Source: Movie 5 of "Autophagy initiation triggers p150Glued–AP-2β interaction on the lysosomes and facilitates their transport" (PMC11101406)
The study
The authors ask whether the kinase complex mTORC1 controls how the adaptor complex AP-2 associates with dynactin, the partner of the motor dynein, and what this means for transport along microtubules. They use rapamycin to inhibit mTORC1 in neurons and in cell lines.

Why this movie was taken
It belongs to a set (Movies 5-8) following TrkB, a neurotrophin receptor and known AP-2 cargo, in axons of living cultured rat hippocampal neurons. Neurons were transfected at 5 days in vitro with TrkB-GFP (expected green) and mCherry-AP-2β (expected red), and imaged two days later on a spinning disc confocal at 37 °C after 2 h in 0.1% DMSO (control) or 100 nM rapamycin. The file does not say which treatment this is. Single two-colour view, no scale bar or clock. Methods give 1 s between frames for 3 min, but the file has 251 frames, so the timing is uncertain.

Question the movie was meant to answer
Where are TrkB and AP-2β in the axon, do they appear in the same objects, and do these move?

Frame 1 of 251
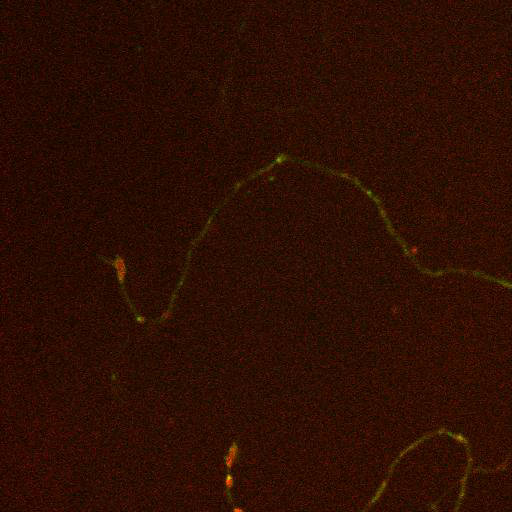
These are thin axon stretches of cultured hippocampal neurons carrying TrkB, the receptor for BDNF, together with AP-2β, a subunit of the adaptor complex best known for gathering receptors into clathrin-coated pits. In axons generally, microtubules point plus-end outward, so kinesins supply receptor toward the tip while dynein, with dynactin, hauls internalised TrkB back toward the soma. Earlier work suggests that AP-2 can also ride with TrkB carriers by binding dynactin. The experiment asks whether mTORC1 activity governs that link; whether this neuron received DMSO or rapamycin is not stated.

At the start, TrkB-GFP lines the long axon almost continuously, probably as surface receptor plus small unresolved vesicles, with brighter puncta that may be carriers or local varicosities. mCherry-AP-2β is distributed differently: it concentrates in the swollen end of this axon, which bears a thin process and is probably a growth cone, and in bead-like swellings of a neighbouring neurite. Both proteins occur in these swellings, but sharing a thick compartment does not prove sharing a vesicle. The compact spot near the bend behind the tip, where TrkB and AP-2β partly overlap, is a better candidate for a shared carrier. One frame cannot show which puncta are moving.

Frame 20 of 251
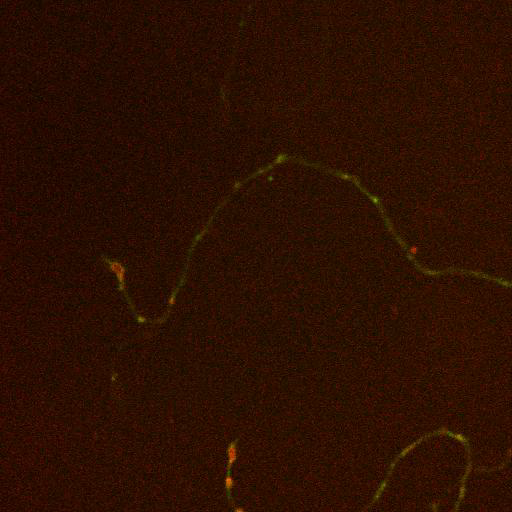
A compact AP-2β-rich structure is travelling back from the axon tip, probably pulled by dynein-dynactin. It starts just past the bend and creeps up the shaft toward the presumed soma side, slowing briefly early on. A TrkB signal moves with it, at first faint and then clearer, making it the better shared-carrier candidate. By contrast, the TrkB-rich spot on the tip side of the bend stays put, so it may be a docked carrier, an adhesion site or a small varicosity.

TrkB moves both ways. The fastest mover is a faint TrkB punctum that leaves the apex of the axon near the start, runs away from the tip for about six frames and then stops; rapid directed motion fits dynein. Another punctum midway along the axon slides toward the tip, probably kinesin-driven, while a brighter one farther back shifts slightly away from the tip and then stalls. None carries obvious AP-2β.

The growth-cone-like ending changes outline, probably through actin remodelling, while keeping its AP-2β. The AP-2β spot beside the proximal shaft does not move, suggesting it is not an active carrier.

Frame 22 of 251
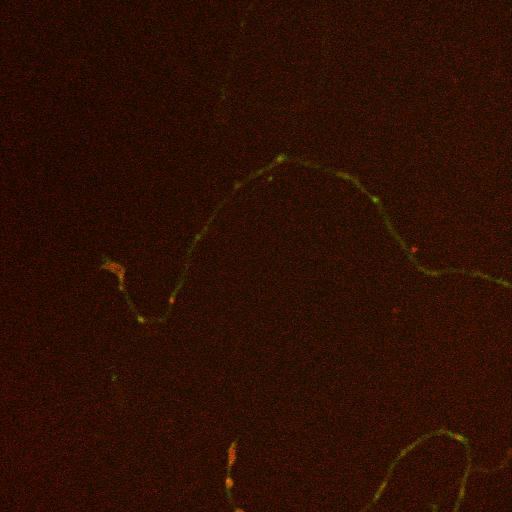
The growth-cone-like tip is remodelling while the AP-2β-rich structure behind it pauses. The tip's swollen body bends and spreads toward its thin process, mostly in the first frame step, and then holds the new shape. AP-2β signal extends with it. Actin rearrangement probably drives this, with cytosolic and membrane-bound AP-2β carried along as the compartment deforms, so the shift is not evidence for motor transport of AP-2β.

The AP-2β structure past the bend barely advances and still overlaps TrkB only partly. A stall this short fits ordinary stop-and-go transport, in which dynein may be opposed by kinesin, lose its grip or meet an obstacle. The frames cannot tell these apart, and two steps say nothing about mTORC1.

The TrkB-rich spot on the tip side of the bend and the bright TrkB punctum farther back stay in place. Other TrkB brightness changes along the shaft are too close to frame-to-frame noise to count as movement.

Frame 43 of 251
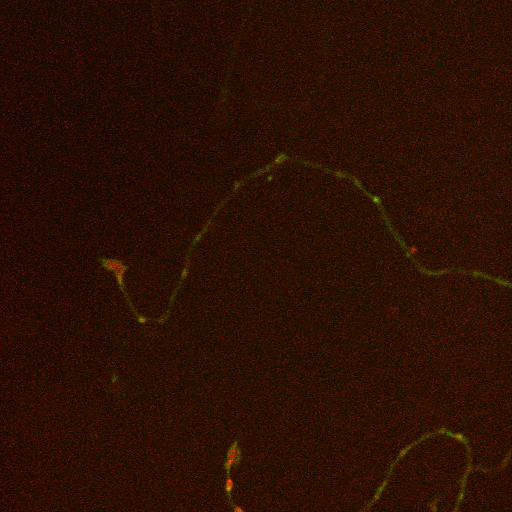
The AP-2β-rich structure resumes its trip away from the axon tip, in steps: it holds or slips slightly back, advances, stalls again midway, then makes its fastest run just before the current frame. Such stop-and-go progress supports dynein-driven transport, though no motor is labelled. A TrkB spot appears just ahead of it early on; the AP-2β structure reaches that spot and stalls there. TrkB then moves with AP-2β through the whole run, which strengthens the case for a shared carrier over a chance meeting. AP-2β looks weaker at the end, probably because the spot is moving fast or is slightly out of focus; AP-2β in the axon ending does not fade.

Farther back, the TrkB punctum that had stopped soma-side of the apex sets off again, away from the tip, and runs into the bright TrkB punctum, which brightens as they merge. It carries no obvious AP-2β.

The tip compacts from its hooked shape, then spreads into a wedge, while the neighbouring neurite's end swelling widens late, with TrkB at its margin around an AP-2β-rich interior. That fits receptor in the surface membrane and AP-2β in a thicker cytoplasm, probably with actin reshaping both endings.

The TrkB spot at the bend and the bright one farther back stay in place.

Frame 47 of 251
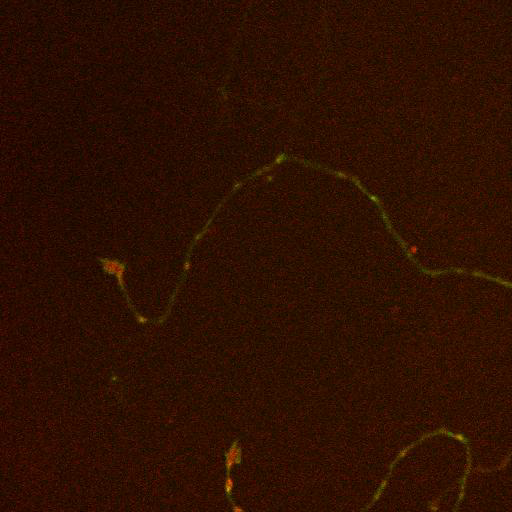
The carrier candidate behind the axon tip ends its fast run and returns to hesitant movement. It takes one more clear step away from the tip, creeps on, then halts or slips slightly back. It is again a compact spot with strong AP-2β and overlapping TrkB, so its weaker AP-2β signal during the run was probably focus or motion between the two channel exposures rather than AP-2β leaving the carrier. The two proteins staying together through run and pause strengthens the shared-carrier reading.

The bright TrkB punctum farther back stays nearly in place but dims as a small TrkB carrier leaves it on the soma side and runs away from the tip, without obvious AP-2β. This is probably the one that ran into it shortly before, so the bright punctum acts here as a stopping place on the route of a dynein-driven carrier. The TrkB spot at the bend and the AP-2β spot beside the proximal shaft do not move. The tip draws in its wedge-shaped margin while keeping its AP-2β, in line with continuing actin remodelling.

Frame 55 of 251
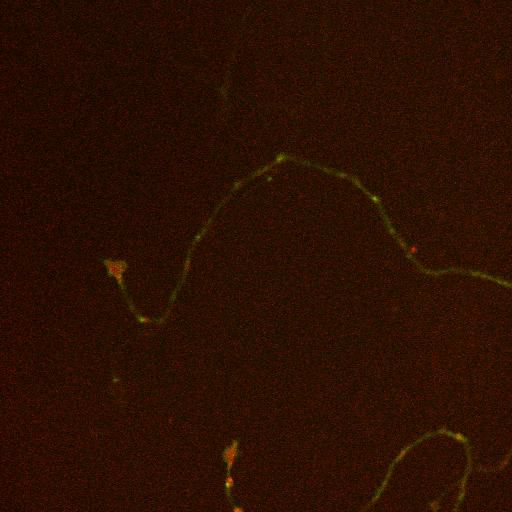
The shared-carrier candidate has stalled, so its fast run has given way to a longer pause. It stays at almost the same place on the shaft but, after starting compact, becomes fainter and more drawn out along the axon, partly recovering once. The AP-2β signal could be spreading along the axon or leaving the carrier, or the structure could be drifting out of focus. The fading weakens the evidence for a stable TrkB/AP-2β unit without disproving it.

Farther back, the small TrkB carrier that left the bright punctum finishes its run on the soma side and pauses there, without obvious AP-2β. Its quick runs contrast with the hesitant AP-2β-bearing candidate, so TrkB probably travels on more than one kind of carrier. A faint TrkB spot lies fixed between the bend and the stalled carrier, at a place the candidate has already passed.

The growth-cone-like ending shortens its pointed process and broadens into a triangle, while the neighbouring ending narrows. Behind that ending, an AP-2β-rich bead now sits beside a TrkB-rich patch, showing that sharing a swelling need not mean sharing a vesicle.

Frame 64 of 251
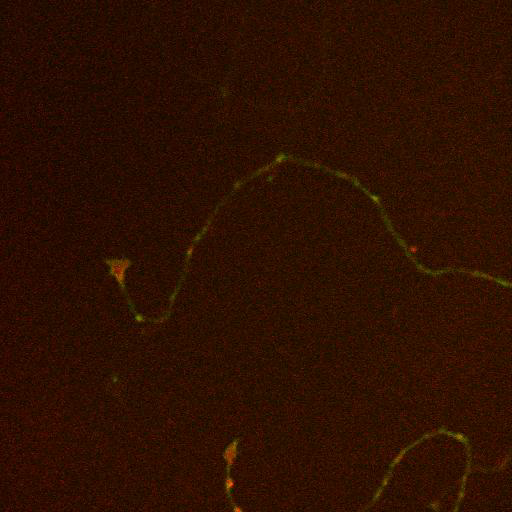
The shared-carrier candidate ends its pause and moves away from the axon tip again, probably as dynein regains the upper hand. It first creeps along the shaft, then takes its clearest steps late in the interval, tightening into a compact AP-2β-rich spot with TrkB moving alongside. This recovery argues against lasting AP-2β loss as the cause of the earlier fading; brief defocus or stretching of the structure is more likely. The carrier now nears a TrkB spot that stays in place ahead of it, so overlap there could soon reflect proximity rather than shared membrane.

The small TrkB carrier on the soma side of the bright punctum also sets off again and runs far along the proximal axon, away from the tip, without obvious AP-2β. Two TrkB-bearing carriers thus move toward the presumed soma at once, the AP-2β-poor one faster.

The TrkB spot at the bend slips slightly toward the tip and then holds, making it loosely tethered rather than strictly fixed, while the faint one between bend and carrier stays put. The growth-cone-like tip extends opposite corners into a broader triangle, probably by continuing actin remodelling.

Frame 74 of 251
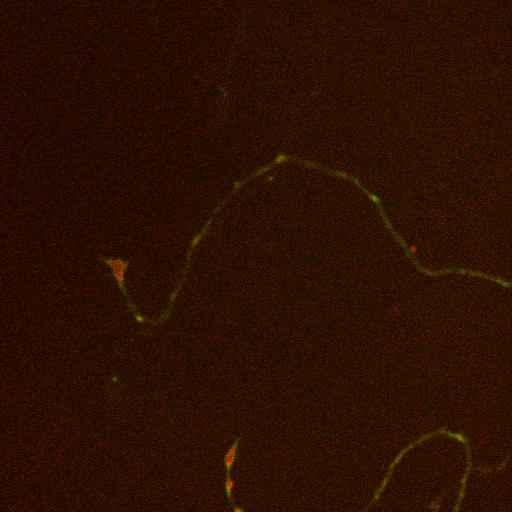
The shared-carrier candidate moves a little farther from the axon tip, meets the stationary TrkB spot ahead and stalls there, much as it did at an earlier TrkB spot. Most of its advance comes in the first half of the interval; it then slips slightly back. AP-2β stays detectable as they meet, concentrated by the end just tip-side of the fixed TrkB spot, and together they form one short, elongated patch. The carrier could be docking there or simply lying too close to resolve well; the slight backward slip argues against full fusion. Overlap here is weaker evidence for shared membrane than overlap during the earlier runs. Repeated stalls beside TrkB spots suggest local crowding or tethering, but two cases could be chance.

Farther back, the small TrkB carrier without obvious AP-2β pauses briefly and then runs on toward the edge of the view on the presumed soma side, which fits long-range dynein transport.

The TrkB spot at the bend and the AP-2β spot beside the proximal shaft stay put. The growth-cone-like tip slightly retracts one corner while extending the other, and the neighbouring ending narrows into a spindle, both keeping AP-2β, probably as actin reshapes them.

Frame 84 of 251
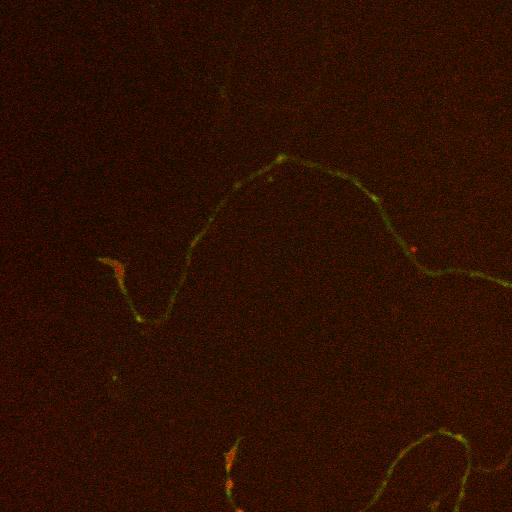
The shared-carrier candidate stays stalled where it met the stationary TrkB spot, so this is a longer hold than a passing collision would need. It jitters just tip-side of that spot, and TrkB and AP-2β remain together as a short streak along the shaft, with AP-2β fainter by the end. The carrier could be tethered or docked, or dynein could be disengaged or balanced by kinesin. The fading alone does not show AP-2β leaving, since an earlier fade reversed. A small TrkB punctum becomes distinct just ahead, on the soma side, without obvious AP-2β. It might have separated from the stalled patch, but no path links them. The faint TrkB spot between bend and carrier and the one at the bend both stay fixed. Far back, the quick TrkB carrier completes its run and leaves the view on the presumed soma side.

The growth-cone-like tip becomes polarised: one corner lengthens steadily into a process while the opposite corner withdraws, turning the triangle into a hook. AP-2β signal extends into the base of that process, probably flowing with cytoplasm as actin pushes the margin outward on one side.

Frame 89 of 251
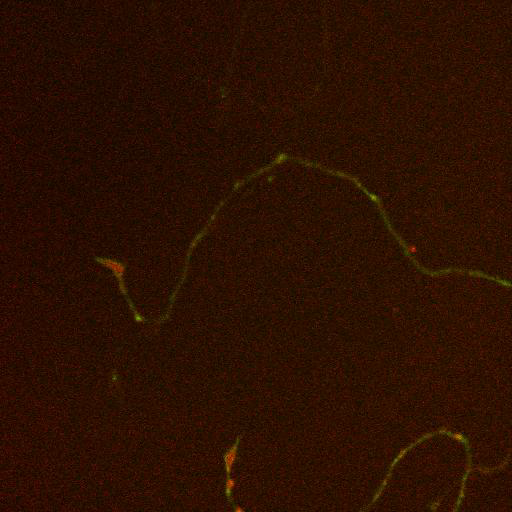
The shared-carrier candidate remains stalled just tip-side of the stationary TrkB spot for most of the interval, so neither motor is producing clear net transport there. AP-2β is faint and hard to separate from TrkB at the site, so this interval adds little support for a shared membrane. At the same time, a faint AP-2β spot with little detectable TrkB moves off from the site toward the presumed soma, passing close to the small TrkB punctum just ahead. It could have split from the stalled carrier or slipped past it from the tip side. If it split, dynein took part of the AP-2β onward while the rest stayed held, but the signal is near the detection limit.

The growth-cone-like tip changes more. Its body withdraws from the axon neck and gathers into a wedge at the base of the process, which lengthens only slightly. AP-2β concentrates in that wedge while the neck thins, probably because cytoplasm shifts forward as actin-based contraction reshapes the ending, rather than because AP-2β carriers travel there.

The TrkB spots at the bend and farther back, and the AP-2β spot beside the proximal shaft, stay in place.

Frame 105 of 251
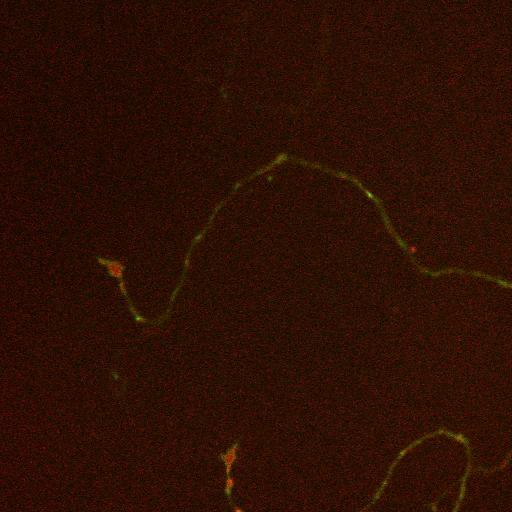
The shared-carrier candidate leaves its stall and reverses. A spot carrying AP-2β, with TrkB moving alongside, separates from the elongated patch and slides back toward the axon tip, mostly in the first half of the interval, then nearly stops. The TrkB-rich spot remains where the two had met. Prolonged contact was therefore probably a temporary encounter or tether rather than complete fusion. A reversal fits kinesin gaining over dynein on the same cargo, and shows that AP-2β on a carrier does not by itself enforce retrograde travel.

The faint AP-2β spot that moved off from the stall site meanwhile continues the other way, along the shaft to the apex, again with little detectable TrkB. AP-2β-bearing objects thus travel in opposite directions from one place, perhaps after fission of a shared structure.

The bright TrkB punctum farther back edges tipward without obvious AP-2β, consistent with loose tethering, while the TrkB spot at the bend holds.

The growth-cone-like tip rounds its wedge into a compact, AP-2β-rich body as its process thins, and the neighbouring ending grows small corners, probably through actin remodelling.

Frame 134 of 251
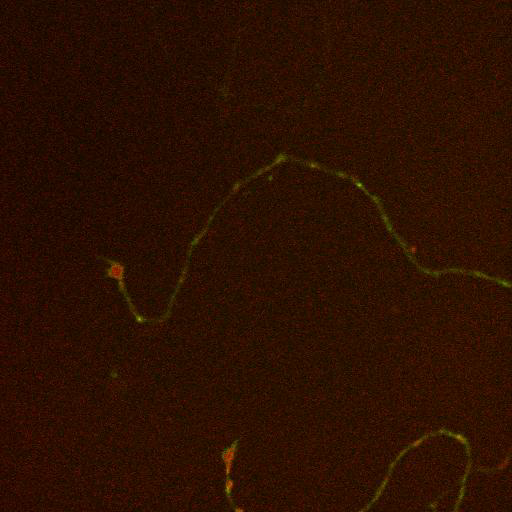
The shared-carrier candidate keeps drifting back toward the axon tip, so its reversal was more than a brief slip. It moves little at first, then faster in the second half, and stalls. AP-2β and TrkB move together throughout, consistent with kinesin-led or bidirectional transport of the same carrier. The TrkB-rich spot it left shifts only slightly.

A second shared carrier sets off from the axon's apex early in the interval and travels away from the tip, then pauses near the end. AP-2β and TrkB follow the same path, so dynein is the likely motor. The faint AP-2β spot that had just reached the apex may have fed or become this carrier, but the bright signal at the apex hides any link. An AP-2β-rich spot also appears on the looped neurite.

The bright TrkB punctum farther back makes its longest tipward move yet, mostly early, then stops. This weakens the idea that it is anchored; a paused carrier is more likely, still without obvious AP-2β.

The growth-cone-like tip first broadens into its process, carrying AP-2β outward, then retracts into a rounded body with a thin remnant. AP-2β returns with the cytoplasm, probably through actin-driven protrusion followed by contraction.

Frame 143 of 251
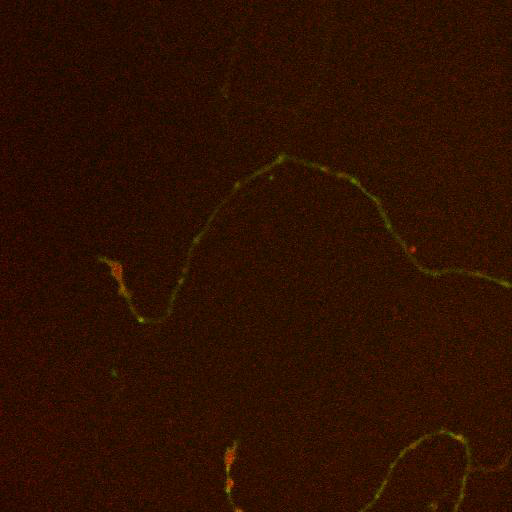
The second shared carrier resumes its run away from the axon tip. It holds at first, then speeds up in the second half of the interval, with AP-2β and TrkB moving together throughout. Dynein is the likely motor. This supports joint TrkB/AP-2β transport beyond the first candidate; a TrkB signal that starts and runs with AP-2β is hard to explain by fixed receptor in the shaft. The bright TrkB punctum farther back again edges tipward and dims, so opposite movements occur on neighbouring stretches of the same axon.

Closer to the tip, the original candidate stays visible as a faint spot with both proteins and makes no clear net progress, so its tipward drift has stalled.

The growth-cone-like ending elongates from its rounded form: its process thickens while AP-2β fills the neck behind, leaving a small swelling there. Cytoplasm probably spreads both ways as contraction relaxes, although AP-2β-bearing membrane entering the neck is also possible.

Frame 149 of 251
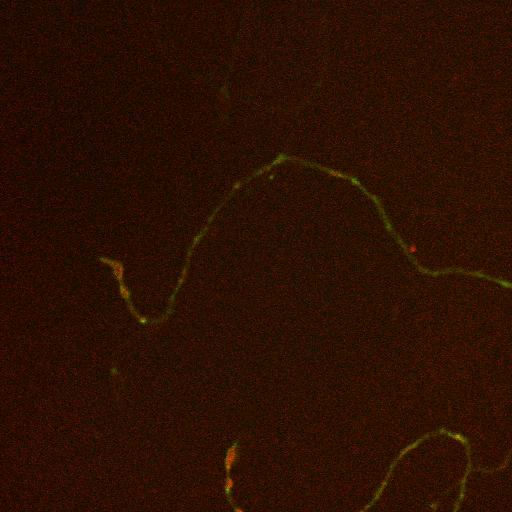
The second shared carrier keeps moving away from the axon tip at a fairly steady pace, probably under dynein, with AP-2β and TrkB still together. It closes on another AP-2β-containing spot ahead that makes little net progress, and by the end the two form one short streak just behind the bright TrkB punctum. They could be bunching behind an obstacle or simply lie too close to resolve; fusion is not shown. The bright punctum, which had been edging tipward, now holds, so it may be blocked, tethered or paused.

Nearer the tip, the original candidate stays paused on the shaft beyond the bend, with AP-2β clearer beside TrkB. The TrkB spot at the bend begins to creep away from the tip, without obvious added AP-2β, so it is not fixed in place. The growth-cone-like body slims and its process points more sharply, while the AP-2β-containing swelling in the neck persists, consistent with continuing cytoplasmic redistribution as actin reshapes the ending.

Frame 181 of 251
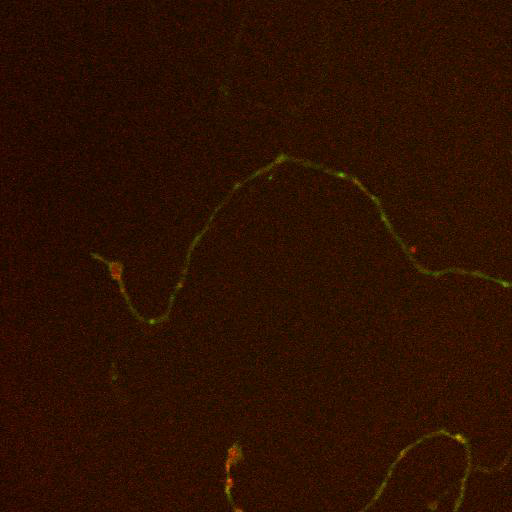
The second carrier candidate gets past the bright TrkB punctum and leaves it on the tip side, so their merged streak was probably an encounter rather than fusion. They stay unresolved for about the first half of the interval; then a TrkB-rich spot separates tipward while an AP-2β-rich spot with some TrkB emerges soma-side, and both nearly stop. Cargoes driven by kinesin and dynein, probably on different microtubule tracks, could pass this way. Exchange of membrane, or of identity while merged, remains possible; the soma-side spot carries less TrkB relative to AP-2β than the carrier that arrived.

The TrkB spot at the bend continues away from the tip, mostly midway, then stops. The shaft around the bend keeps its course, so the spot probably moves along it like a long-paused carrier, without obvious AP-2β. The original candidate beyond the bend shifts only marginally tipward.

The growth-cone-like ending loses its neck swelling, apparently into the rounding body, while its process lengthens and thins. The neighbouring ending broadens late, both probably through actin remodelling.

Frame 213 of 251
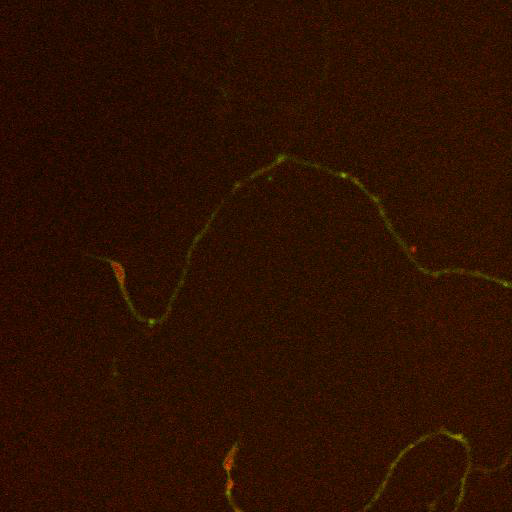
Axonal transport is active in this interval, in both directions. The original candidate leaves its pause, darts toward the axon tip, then turns within a few frames and runs back past where it started before slipping slightly. AP-2β and TrkB follow this zigzag together, which fits kinesin and dynein taking turns on one shared carrier.

Near the bright TrkB punctum, a compact AP-2β-rich spot leaves the second candidate's site on the soma side and makes the longest run yet, with brief pauses, far into the proximal axon. TrkB on it is faint. AP-2β stays at the departure site but dims, so either the second candidate split or one of several AP-2β-bearing structures left. One of the runner's pauses is beside a TrkB punctum, which then slides tipward, so crowding or a brief contact between cargoes is possible.

The TrkB spot at the bend holds again, and the bright TrkB punctum shifts only marginally toward the soma.

The growth-cone-like tip slims from a rounded body into a tapered one, its process thinning and slightly lengthening while AP-2β fills toward the neck. The neighbouring ending narrows early and extends a pointed process. Actin remodelling probably continues in both.

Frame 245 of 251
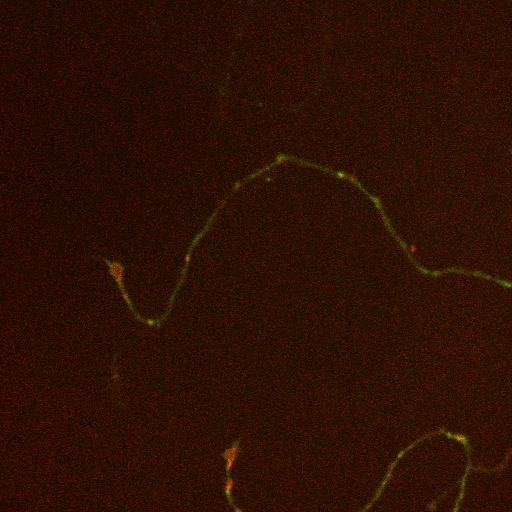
The original shared carrier runs away from the axon tip again. It holds or creeps for about the first half of the interval, then moves off, fastest late on, before slowing; dynein is the likely motor. It can be followed without a clear gap from its earlier zigzag, so this is the same cargo recovering its retrograde direction. Around midway a faint spot with both proteins probably runs up from the tip side and joins it, just before it brightens; merging carriers or simple overlap would look alike. AP-2β and TrkB then move as one compact spot.

Far back, the AP-2β-rich runner finishes its run toward the presumed soma early in the interval. AP-2β just soma-side of the bright TrkB punctum brightens again, so part of the second candidate's AP-2β stayed there after the runner left. The bright punctum edges slightly tipward, while the TrkB spot at the bend holds.

The growth-cone-like tip broadens into a wedge, then rounds up as its process shortens, and the neighbouring ending widens late, probably through actin remodelling.

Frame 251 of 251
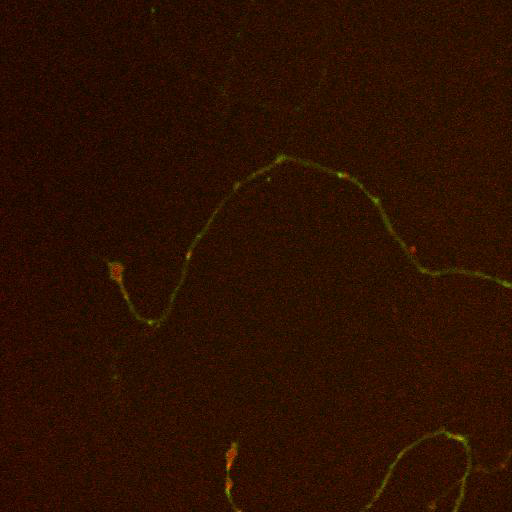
The original shared carrier, on the shaft beyond the bend, slows after its run and creeps a small step farther from the axon tip by the end. AP-2β and TrkB stay together in a compact spot, so their association survives the slowdown, as expected if dynein-driven transport pauses without the cargo losing AP-2β.

Farther back, AP-2β signal that lay just soma-side of the bright TrkB punctum now abuts it, a short tipward shift. This could be a reversal of what remains of the second carrier or AP-2β redistributing along the shaft; joining the punctum is not shown. The TrkB spot at the bend stays paused.

The growth-cone-like tip becomes blunter and the neighbouring ending narrows to a spindle, probably through actin remodelling.

Overall, some AP-2β travels with TrkB, haltingly and in both directions, while other TrkB runs quickly toward the presumed soma or drifts tipward without obvious AP-2β, and some AP-2β runs with little TrkB. Without the treatment identity, none of this can be assigned to mTORC1.

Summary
Axons use dynein-dynactin to haul internalised TrkB toward the soma and kinesins to carry cargo toward the tip. Here, TrkB lines the axon continuously with scattered puncta, while AP-2β concentrates in the axon endings and a few shaft spots. One AP-2β-rich carrier with TrkB can be followed through almost the whole movie. It moves haltingly away from the tip to about frame 70, stalls beside a TrkB spot until about frame 88, slides back tipward by frame 127, waits, darts tipward and returns (186–202), then runs away from the tip again by frame 251. A second shared carrier leaves the apex at about frames 112–118, heads toward the presumed soma and passes a bright TrkB punctum by frame 181. From there an AP-2β-rich spot with little TrkB makes a long run toward the presumed soma (191–221). TrkB without obvious AP-2β also moves: quick runs toward the presumed soma (4–10, 26–34, 44–80) and slower tipward drifts. Both axon endings reshape repeatedly, probably through actin, with little net growth. At the stated 1 s interval the movie would last about four minutes, but that timing is uncertain.

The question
The movie largely answers it. TrkB occupies the whole shaft; AP-2β is enriched in endings and sparse spots. Some puncta contain both and move: in two carriers, AP-2β and TrkB tracked separately follow the same path through runs, pauses and, in one, reversals (1–74, 86–134, 181–251; 118–150). Fixed TrkB in the shaft cannot explain that, although the microscope cannot show whether they share one membrane. Net motion of these two is away from the tip, with tipward episodes at 88–127 and 186–193. Other TrkB moves without obvious AP-2β, fastest toward the presumed soma, and some AP-2β moves with little TrkB (about 83–104, faint; 191–221, clear). The AP-2β spot beside the proximal shaft does not move. With no treatment label, the movie shows nothing about mTORC1.

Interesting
First, a carrier with AP-2β and TrkB reverses repeatedly (88–127, 186–202). AP-2 linked to dynactin may therefore not fix direction, and kinesin may stay on the same cargo. Confidence in the reversals is high, in the cause low. In other neurons AP-2μ carriers also move both ways, about 22% retrograde and 8% anterograde (PMC5385568). Labelled dynactin and kinesin, plus acute dynein inhibition, would test this.

Second, AP-2β-rich spots with little TrkB run toward the presumed soma from sites where a shared carrier had stalled (83–104, 191–221). Carriers may divide there, or different AP-2β structures may only pass. Confidence is moderate for the second run and low for the first and for division. Faster imaging with an autophagosome marker such as LC3 would help.

Third, the first carrier stalls beside TrkB spots (by frames 38 and 74), but also pauses where none stands out (47–55, 127–165), and it returns to the same stretch of shaft. TrkB-carrying amphisomes stop at presynaptic boutons in hippocampal axons (PMC6884526), so these may be such sites. Confidence is low. Kymographs from many axons with a synaptic marker and randomised pause positions would show whether pauses cluster there.

Fourth, AP-2β stays enriched in the endings as they change shape (frames 47, 89, 149, 251). It could be an endocytic reserve or simply fill thick cytoplasm. The enrichment is clear, but its cause is not. A volume marker, clathrin labelling and photobleaching recovery would separate these.

